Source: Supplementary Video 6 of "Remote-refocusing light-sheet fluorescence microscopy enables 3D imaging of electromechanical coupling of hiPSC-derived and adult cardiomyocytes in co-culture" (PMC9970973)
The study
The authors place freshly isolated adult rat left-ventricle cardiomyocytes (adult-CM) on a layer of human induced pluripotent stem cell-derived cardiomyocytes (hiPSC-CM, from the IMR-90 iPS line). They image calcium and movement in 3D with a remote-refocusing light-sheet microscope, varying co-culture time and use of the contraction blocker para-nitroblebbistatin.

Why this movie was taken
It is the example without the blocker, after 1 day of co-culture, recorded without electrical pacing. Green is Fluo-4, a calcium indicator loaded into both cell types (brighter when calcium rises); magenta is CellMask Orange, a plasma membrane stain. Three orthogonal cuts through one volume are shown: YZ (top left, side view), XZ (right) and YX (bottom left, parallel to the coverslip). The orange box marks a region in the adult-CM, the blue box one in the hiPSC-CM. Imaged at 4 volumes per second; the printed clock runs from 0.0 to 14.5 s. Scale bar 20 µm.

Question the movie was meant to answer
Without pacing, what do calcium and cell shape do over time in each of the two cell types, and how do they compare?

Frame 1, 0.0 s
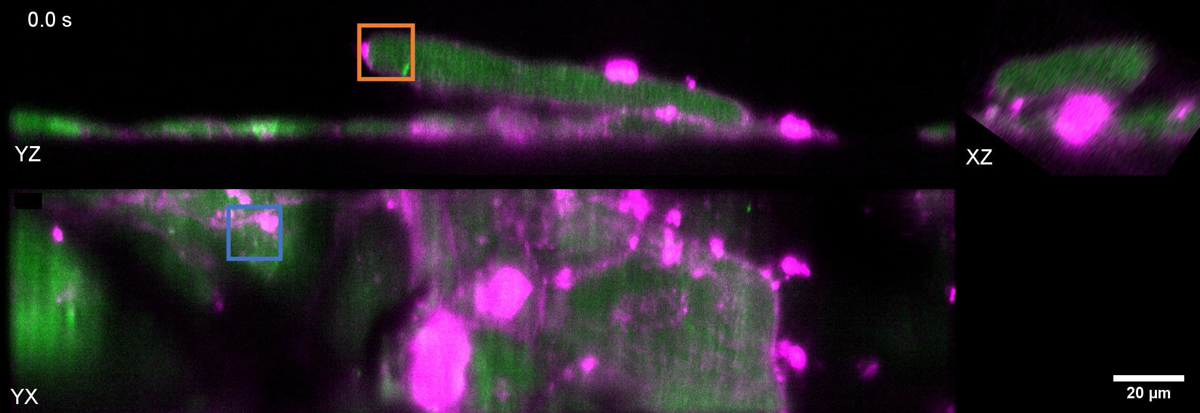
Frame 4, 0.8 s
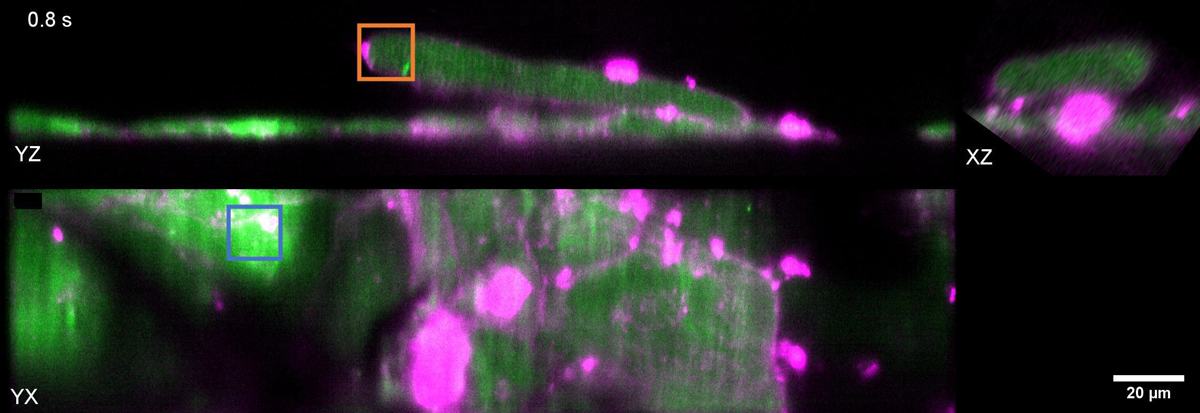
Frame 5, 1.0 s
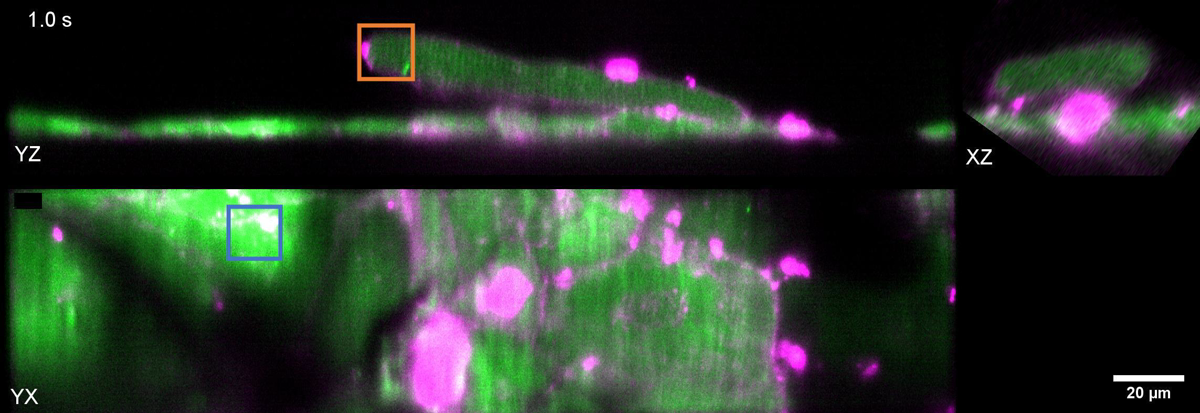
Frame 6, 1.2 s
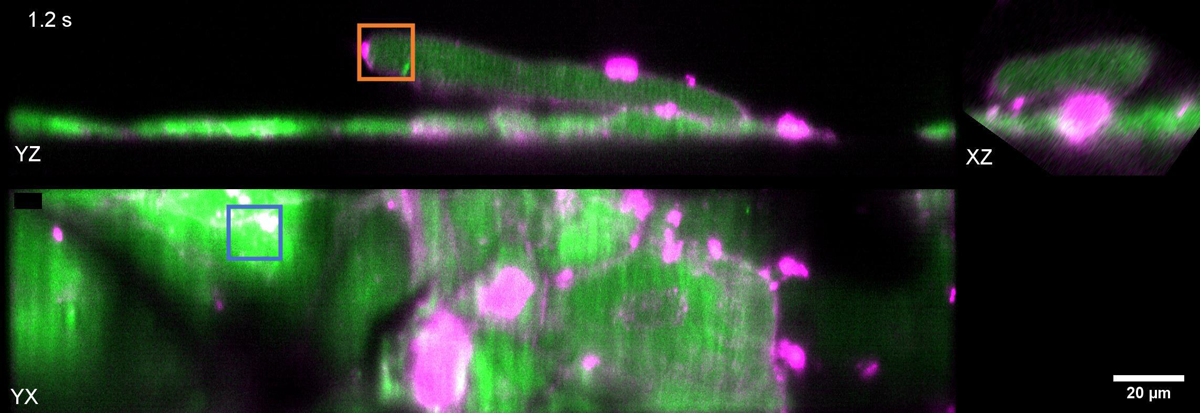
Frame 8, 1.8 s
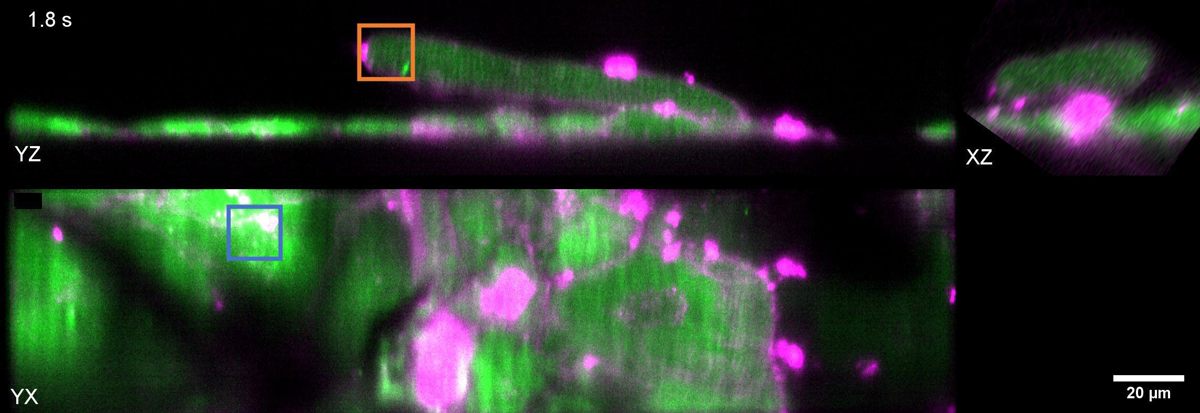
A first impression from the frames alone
Part of the boxed cell steps to a brighter resting level after the first beat and stays there. Seen: this region is modest in Fluo-4 at the start and creeps up by about 10% before the first beat. At 4.0 s it is still about 30 to 70% above its starting level, while most neighbours return to within 5 to 20%. The side view shows a bright block with a sharp edge against the adjoining cell, which empties much more fully. Puncta stand out in it. The following pauses show no further step of this size. Inference: a store or mitochondria took up and held calcium, clearance is locally poor, or the region shifted into the imaged plane. The sharp edge suggests that neighbours sharing a beat do not equalise calcium. No comparable early creep is noted before beats two and three, so it could be an effect of illumination onset.

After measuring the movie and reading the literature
Cell patch stays bright after its first beat
In one recording, a speckled patch inside a stem-cell-derived heart cell kept a brighter calcium-dye signal after the first filmed beat; part of the apparent jump is the cell layer shifting in depth, and the rest may be dye in or around an internal compartment, which was not tested.

The brighter resting patch is real in this recording, but it did not repeat in any of 4 others, and its cause could not be tested: there is no organelle marker, no ratiometric dye and no illumination before the first beat.

In the flat slice, the lower box rises from 105 to about 145 and the tip from 85 to about 132 between the opening frames and the rest before beat 2; most neighbours rise 10-18%, one 30%. No second step of this size follows.

Part of this is movement. The layer rises by a fraction of a micrometre in both channels, and the displayed plane cuts its sloping upper surface. CellMask creeps up with Fluo-4 in frames 1-3, and its pattern sharpens by about 20% in the patch. The early creep is therefore probably mostly settling; Video 8 opens with a similar rise and shift.

A dye-specific part survives. Summed through depth, block Fluo-4 stays 27-30% up while CellMask gains about 2%; but neighbours are 13-23% up, so the excess is modest. The depth projection, Video 7, shows a reticular cluster of about 12 x 16 um inside the cell. Selected from the first three frames alone, it rises 30% against 13% in its gaps; a second cluster, in the left cell, rises 22% against 5%. A third ramps throughout. In the slice, 7 of 102 textured tiles gain more than 1.3-fold in Fluo-4, five of them on the two clusters, against 0 of 121 in CellMask.

Other results limit this. Both clusters lose contrast by the third rest. The left one still responds to beat 2. Some tiles in Video 10 change with no beat between windows, 5 of 80, so the tile count alone proves little. Video 1 gives 0 of 61, Video 4 0 of 16, and Video 8 is ambiguous.

The leading but untested reading is dye in or around an organelle network, perhaps mitochondria, that gained calcium near the first filmed beat. The main rival is a light-triggered change, because unfilmed beats should already have filled a slow store; the authors raise a photoinduced response for the adult cell. The idea that neighbours fail to equalise calcium is not supported: the sharp edge lies within one cell.

Fig 6c already plots the box average, resting at 0, then about 0.18, then about 0.2, apparently without comment. Slow mitochondrial calcium in heart cells is known (PMC8818789). What remains new is small: where in the cell the plotted step sits, and that depth shift inflates it.

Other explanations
(a) Depth shift alone, about 0.15. For: parallel CellMask creep, CellMask contrast up about 20% in lower box and tip. Against: depth-integrated CellMask +2% with Fluo-4 +27-30%; early-mask projection +30%; left-cluster CellMask contrast flat (0.98 to 1.0); 0 of 121 CellMask tiles gain over 1.3-fold.
(b) Light-induced change at illumination onset (leak, dye redistribution, unquenching), about 0.3. For: unfilmed beats should have filled a store already; the third cluster ramps throughout; left-cluster contrast in the slice already rises from frame 1; Video 8's baseline climbs from 69 to 89; the authors suggest a photoinduced response for the adult cell. Against: the boxed patch rises around the beat and then plateaus under constant light. Untested.
(c) Incomplete cytosolic relaxation, about 0.1 for the cluster: explains the general +10-20%, not the reticular pattern.
(d) Neighbouring cells not equalising calcium: not supported; the sharp edge belongs to a cluster inside one cell.
(e) Display scaling or spliced frames: no repeated frames (all differences above 3.5); clipping hides only peaks.

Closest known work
Source PMC9970973 (opened): Fig 6c plots the box average; what is left is that the step sits in a reticular cluster and is inflated by depth shift.
Nearest other paper: PMC8818789 (opened, passages): rat myocyte mitochondrial calcium with dhRhod-2, slower than cytosolic; states uptake can be gradual or beat-to-beat and cites diastolic accumulation. Same: slow compartment signal. Differs: adult paced cells, mitochondrial dye, no patch that steps at one beat.
PMC6042741 (opened, passages): mitochondrial calcium flux modulates beating, including hiPSC-CM; no retained step seen in the passages read.
PMC8326789 (opened, passages): peroxisomal calcium uptake, beat-to-beat in neonatal rat myocytes, after store depletion in hiPSC-CM; slower decline than cytosol in HeLa. An alternative organelle.
PMC9527904 (not opened, search result only): perinuclear versus intrafibrillar mitochondria.
Left as new: only the descriptive case of 2 clusters in one recording.

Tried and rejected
Shift alone: depth integration, shift-and-gain fits and projection; insufficient but a real contributor. Selection bias: my first Video 7 masks came from late frames, which favours a rise; masks from frames 1-3 still give +30% and +22%. Phase correlation gave at most 0.1 px but missed the vertical shift that centroid and profile fits show, probably anchored by overlays, so it is not used. General sharpening: CellMask tiles 0 of 121; three bright Video 7 features end dimmer, one after first rising. But in Video 7, 14 of 60 textured tiles gain over 1.3-fold (4 lose), so the gain is not confined to the boxed cluster; several of these are over the two clusters and the right one, others are faint. Video 8 hot spots: CellMask rises too (122 to 153), not counted. Delayed filling of the left cluster after the beat: clear in the projection but earlier in the slice, so I no longer rely on it. Tile rate alone does not separate the main movie (7 of 102) from a beat-free interval of Video 10 (5 of 80); only size (up to 2.27 against 1.77) and location do.

